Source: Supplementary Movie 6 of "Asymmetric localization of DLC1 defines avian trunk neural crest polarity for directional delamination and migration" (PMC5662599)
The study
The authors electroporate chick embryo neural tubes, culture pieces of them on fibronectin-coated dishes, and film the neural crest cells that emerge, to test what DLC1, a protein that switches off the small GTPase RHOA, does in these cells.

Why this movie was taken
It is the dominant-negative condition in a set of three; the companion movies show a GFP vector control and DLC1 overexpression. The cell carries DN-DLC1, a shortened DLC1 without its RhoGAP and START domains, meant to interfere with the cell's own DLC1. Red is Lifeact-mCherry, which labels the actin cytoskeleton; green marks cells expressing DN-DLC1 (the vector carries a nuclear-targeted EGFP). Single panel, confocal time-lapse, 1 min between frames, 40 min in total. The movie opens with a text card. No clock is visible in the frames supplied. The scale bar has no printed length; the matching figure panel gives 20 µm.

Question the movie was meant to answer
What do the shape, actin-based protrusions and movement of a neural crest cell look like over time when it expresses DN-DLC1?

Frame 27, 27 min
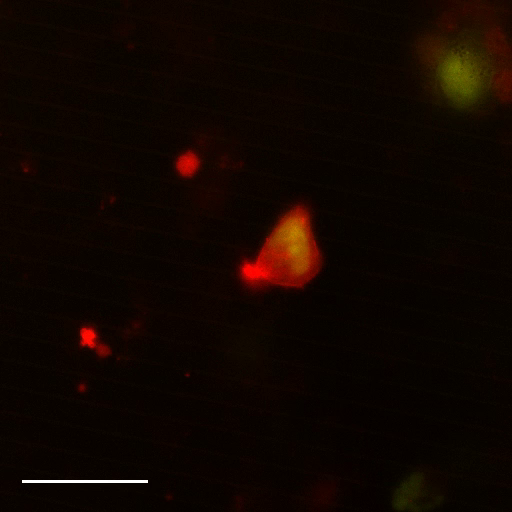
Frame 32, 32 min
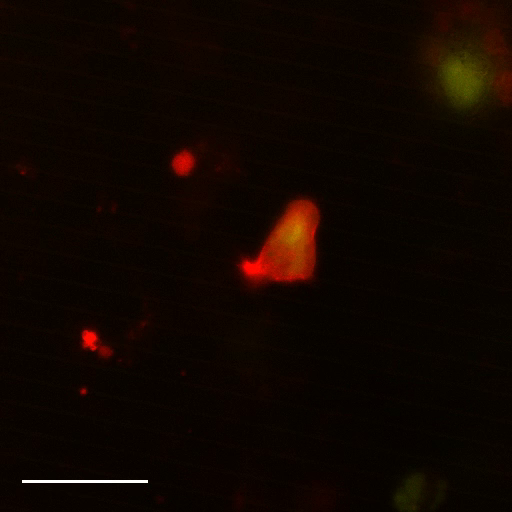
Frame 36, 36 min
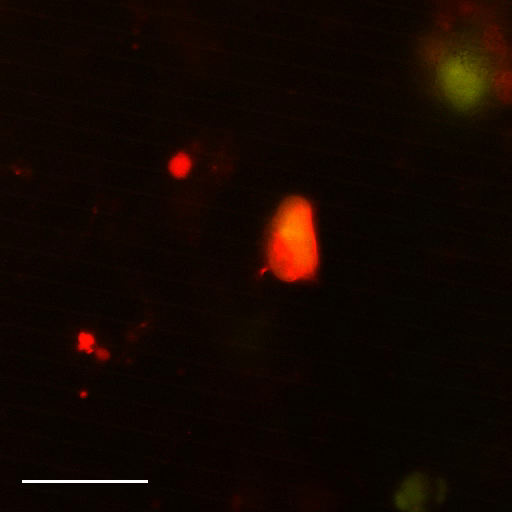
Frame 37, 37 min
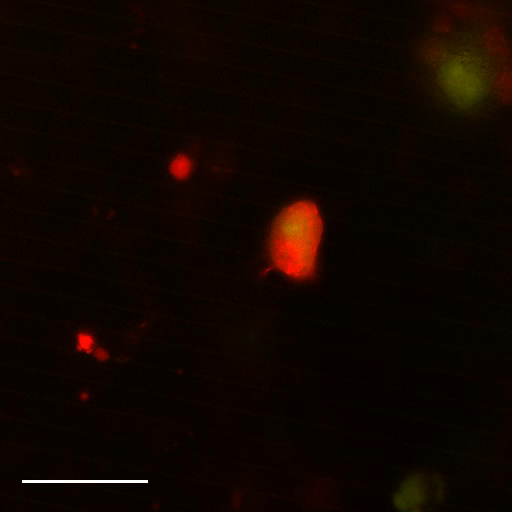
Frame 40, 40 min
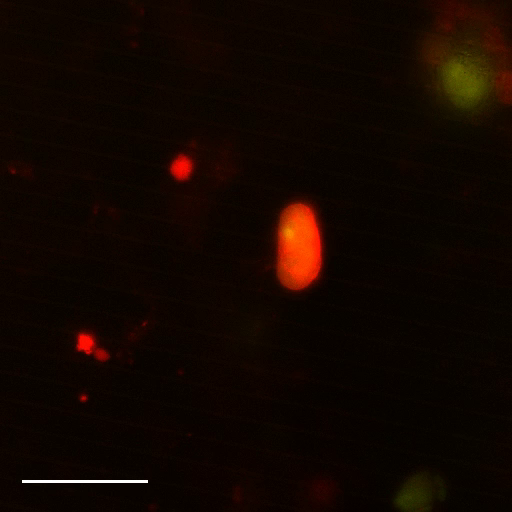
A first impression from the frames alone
The nucleus releases EGFP within about two minutes, before the cell loses its anchor. Frames: the nucleus stays distinct to about 31 min, EGFP has spread through the cell body by 33 min, and the actin-rich tip collapses only between 34 and 35 min. My earlier notes put the nuclear-to-cytoplasmic ratio at about 7 falling to about 3, with total EGFP steady. Detachment therefore cannot have caused the leak. The nucleus had been bending for more than 10 min, and actin had just thickened along the neighbouring flank at 29-31 min. Knowledge: strong actomyosin tension can rupture interphase nuclei. Inference: loss of DLC1 function may load the nucleus until its envelope fails, a consequence the background does not mention. Mitotic envelope breakdown, early death and photodamage remain open.

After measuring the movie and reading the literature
Nucleus loses its contents as cell starts blebbing
In the single filmed neural crest cell with DLC1 blocked (1 of 1), a green protein normally kept in the nucleus spread into the rest of the cell over a few minutes as the cell began to bubble at its surface, shortly before it let go; one film without DNA or death markers cannot tell whether it was dying, dividing or tearing its nucleus.

What would decide the cause is missing: no DNA, caspase, membrane or lamin marker, no ROCK inhibition, and only one DN-DLC1 cell with a nuclear marker. The observation can be confirmed; its cause cannot.

In that cell (1 of 1), nuclear-targeted EGFP is retained for 30 minutes and then lost. The nucleus-to-cytoplasm ratio is 11-16 to frame 30 and falls to 8.1, 5.3, 3.7, 4.1 and 3.2 in frames 31-35, with total EGFP steady. An index unaffected by display gain is 0.045-0.059 in all 29 earlier frames, then climbs from 0.079 to 0.210; the same script finds no late rise in the control or DLC1 cell, 0 of 2. Focus is stable.

Two corrections matter. Release starts at frame 31 and fills the cytosol over about 3-5 minutes. And it is not an isolated event before detachment: large blebs appear at alternate poles from frame 32, within a minute of the leak. The actin tip gives way only at 34-35, so tip collapse did not cause the leak. Whether leak or blebbing leads cannot be resolved at one frame per minute.

Some measurements cut the other way. The ratio rebounds to 5.5 at frame 39 and the index drops to 0.12-0.13, although EGFP still covers 80-85% of the cell, so partial recovery is not excluded. Pre-leak cytoplasmic signal was already higher than in the other two cells. Frames 36 and 38-40 carry a gain step.

Early death or acute stress is my leading inference (about 0.4): leak, blebbing and later shrinkage come together, and nuclear leakiness with ROCK-driven blebbing is described in apoptosis. Contractile rupture (0.25) fits raised RHOA and HeLa precedent, but the flank actin is slight and brief. Mitotic entry (0.25) stays open: chicken cells leak GFP-NLS in early prophase. Small nls-EGFP can also escape when import stops (established knowledge), so rupture is not shown.

Fig. 4a prints this cell at 30 and 40 minutes and the text calls the protrusions blebs. Figs 3 and 8, the movie descriptions and the passages returned from text and review file do not mention EGFP leaving the nucleus; supplementary figures could not be opened. Nearest known is PMC5527285. What is new is one DN-DLC1 crest cell. The useful point is a caution: the 40-minute image of this cell may show a dying or dividing cell, not a steady shape.

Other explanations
(a) Contractile interphase rupture caused by DN-DLC1 (first reader), about 0.25; tied specifically to loss of DLC1, about 0.12. For: DN-DLC1 raises RHOA-GTP in neural tubes and total FRET in crest cells (n = 148 cells); RHOA-ROCK excess ruptures HeLa nuclei with NLS-mCherry efflux, 56 events in 292 cells; nuclear solidity fell from about 0.95 to 0.89-0.92 at frames 26-30. Against: flank actin slight and brief; no herniation or local jet seen; gradual filling; ROCK activation alone deformed but did not fragment nuclei with an intact lamina. Lack of clear recovery in 9 min is not decisive, as reported ruptures last 15 min on average.
(b) Mitotic entry, about 0.25. For: retraction, rounding, retraction-fibre-like threads; GFP-NLS leaks in early prophase of chicken DT40 cells before lamina disassembly; nls-GFP spreads at mitotic entry in zebrafish trunk crest. Against: small concave nucleus with a satellite body, strong blebs while still anchored, bean-shaped end state, no visible plate; none is decisive without DNA.
(c) Photodamage as sole cause, about 0.07: two other cells filmed for the same time did not leak, but laser dose per cell is unknown; a dim neighbour in the same field showed no sudden change to frame 35.
(d) Focus, thickness or display artefact, about 0.03: contradicted by steady total EGFP, stable debris and the gain-independent index.

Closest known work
Nearest: PMC5527285 (opened). Loss of myosin phosphatase in HeLa cells causes RHOA-ROCK-dependent nuclear rupture with NLS-mCherry efflux; 56 events in 292 cells, 0 in 83 controls, mean 15 min, apoptosis judged absent. Same: nuclear marker efflux with raised RHOA-pathway activity. Differs: other gene and cell type, two-way reporter, rescue by inhibitors. Left as new here: only that one DN-DLC1 avian crest cell does something similar-looking, coincident with blebbing.
PMC13661264 (opened): zebrafish trunk crest, about 5% transient nls-GFP leak without rupture under confinement; spread at mitosis. Same lineage and reporter type; differs in size, cause, no DLC1.
PMC8823707 (opened): chicken prophase GFP-NLS leak before lamina disassembly; DT40 cells.
PMC7184752 and PMC8508646 (opened): reviews of nuclear leakiness and ROCK-driven blebbing in apoptosis.
PMC2464714 (opened by keyword): the passages returned say nothing on nuclear integrity.
Searches joining DLC1 or RhoGAP loss to nuclear rupture returned no paper making that link in titles or openings.

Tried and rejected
Focus drift, thickness and display scaling as the cause of the spread. The late brightening as wholly biological: fixed objects brighten too in frames 36 and 38-40. An instantaneous burst: filling is stepwise. Lifeact entering the nucleus as a second barrier test: red already overlies the nucleus before the leak. First control ratios used a background that made the GFP control swing between 12 and 252; replaced by the gain-independent index. Constant-footprint EGFP fraction: same direction (0.36 to 0.55) but confounded by nuclear size early on. FRET movies as replicates.

